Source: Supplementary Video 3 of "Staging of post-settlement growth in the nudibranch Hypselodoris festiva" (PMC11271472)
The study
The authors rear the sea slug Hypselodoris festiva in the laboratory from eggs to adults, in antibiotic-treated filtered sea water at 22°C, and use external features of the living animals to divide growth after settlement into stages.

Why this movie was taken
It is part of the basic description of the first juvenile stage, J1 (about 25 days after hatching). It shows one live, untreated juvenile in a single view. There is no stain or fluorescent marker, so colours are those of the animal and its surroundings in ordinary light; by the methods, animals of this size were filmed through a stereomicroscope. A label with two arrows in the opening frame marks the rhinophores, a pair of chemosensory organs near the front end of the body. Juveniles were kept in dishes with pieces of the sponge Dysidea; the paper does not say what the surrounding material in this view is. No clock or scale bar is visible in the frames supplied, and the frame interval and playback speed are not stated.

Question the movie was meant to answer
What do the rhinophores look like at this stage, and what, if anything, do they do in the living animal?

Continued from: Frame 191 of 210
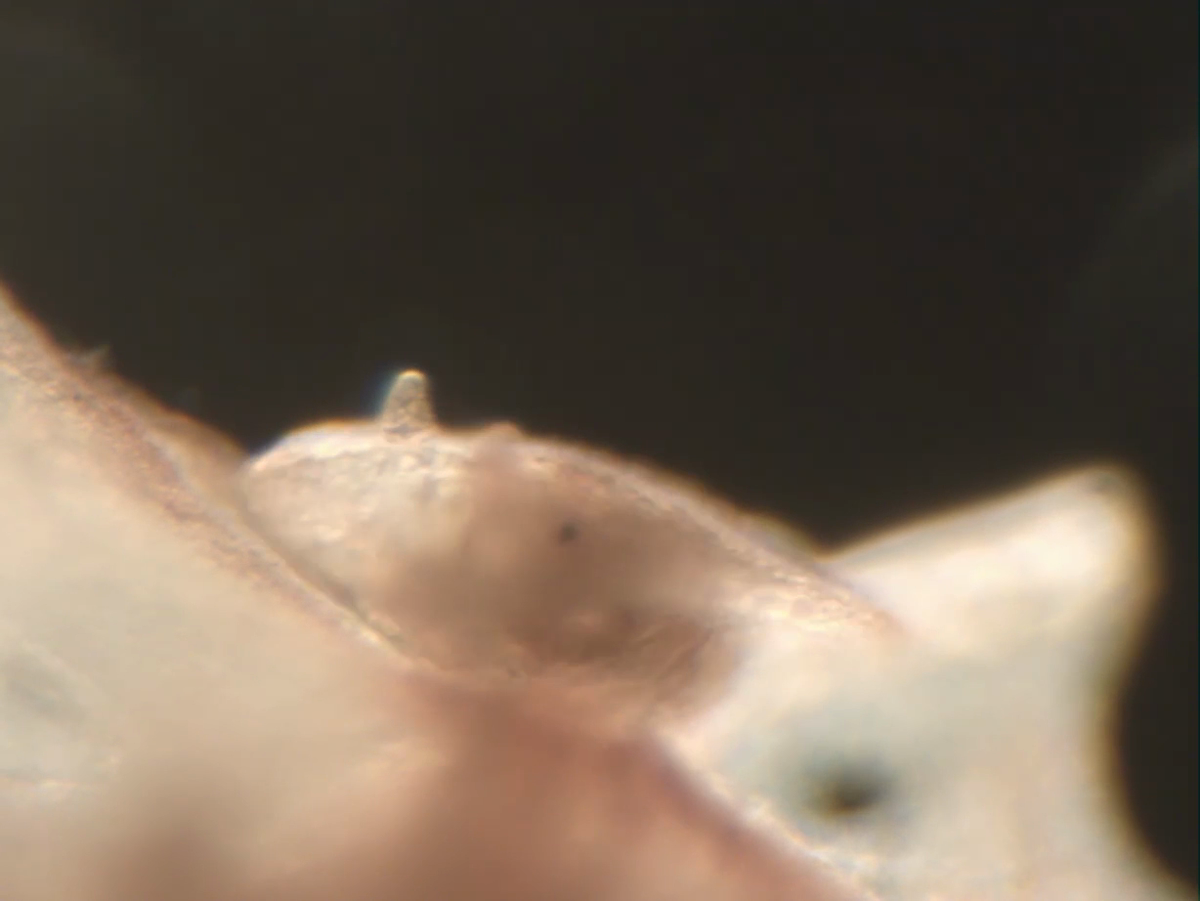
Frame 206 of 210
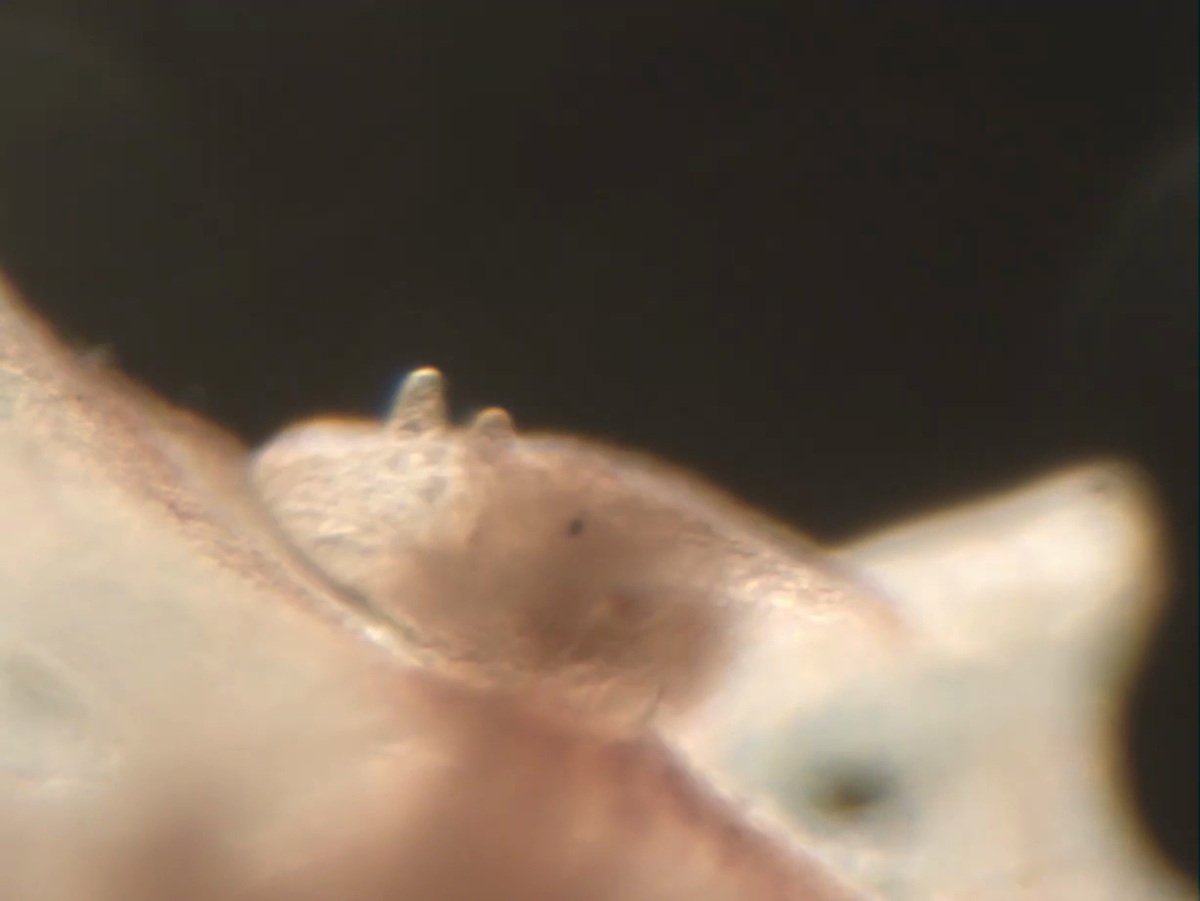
The juvenile brings its rear rhinophore partly back into view while the front one stays out at nearly full length. The bump left at the end of the last interval grows gradually into a rounded knob, making it more likely to have been the tentacle tip than raised mantle. The mantle beside it does not drop, so simple uncovering explains this return less well than the earlier one. Partial relaxation of one retractor, with body fluid refilling that tentacle, fits better and mildly supports separate control of the two sides.

Head movement still contributes. The front tentacle tilts and shifts slightly back toward the trunk while the rear one emerges nearer to it, as a small head turn could produce, and the dark spot rises slightly. The knob remains well short of the front peg, so recovery is incomplete in this view. The mantle front stays low against the sponge without visible rasping, and neither tentacle shows clear lamellae.

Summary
The J1 juvenile holds out two short rhinophores from its head. Body-fluid pressure probably extends them and retractor muscle withdraws them, as is thought for other sea slugs. Real speeds and durations are unknown: each view is repeated for several frames before the next, so the movie holds only about thirty separate moments, and the labelled pauses are held stills.

Both rhinophores stood out at the start (frames 1–16, one picture). They then shifted with the head as the animal turned, drew back and raised its mantle front, with its mouth against the sponge (36–77). Both withdrew together by frame 90 while the body barely moved, and the authors' label places them in a "cavity". They were still in at 116, in practically the same picture as at 90, and out again by 126 at about their earlier visible heights, so retraction is reversible. Later, body-wall and foot muscle probably moved the head back and forth while the front rhinophore stayed out. The rear one sank from view (161), reappeared (171), sank again and vanished just before 191, and partly returned (206). Separate retraction fits this best, with head tilt and mantle movement contributing.

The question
The movie answers partly. It clearly shows rhinophores at J1 as small, blunt, translucent pegs (frames 1, 77, 146). Early transverse ridges on one were not confirmed as lamellae, and the front one later looked grainy, without clear stacked lamellae. It also clearly shows that both can be withdrawn (77 to 90, still in at 116) and pushed out again (126), since head movement was too small to hide both. The cavity rests mainly on the authors' label, because no rim is resolved. The movie does not show what triggers retraction, how long it lasts, or whether the rhinophores sense odours. With one animal and no stimulus, protection and chemosensation remain inferences.

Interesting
The rear rhinophore sank and returned while the front one stayed out (146–206). The mantle outline beside it did not rise to cover it when it vanished before 191, and did not fall to uncover it when it came back (206). This suggests that each side has its own motor control, allowing one sensor to stay exposed. I am moderately sure, because head tilt changes at the same time. Filming from above while touching one tentacle would test this.

Pulling the head back did not by itself retract the front rhinophore (36–51, 146), and paired retraction happened with little body movement (90). Tentacle retractors may therefore be controlled separately from body-wall muscle. I am fairly sure of the dissociation for the front tentacle, less so of the neural cause. Graded touch or odour pulses with timed video, followed by labelling of muscle and nerve, could test it.

A small dark spot behind the rhinophores moved with the body (faint from 51, clear by 141–206). It is probably an eye beneath the skin: the authors' J2 movie shows a similar pair at the front of the digestive gland, and in juvenile Aeolidiella the rhinophores arise in front of the eyes (PMC2822759). It could give a J1 animal light sense; I am fairly sure of its identity but have no evidence of function. Sections or opsin staining, then shadow tests, would check whether it is an eye and whether light affects withdrawal.

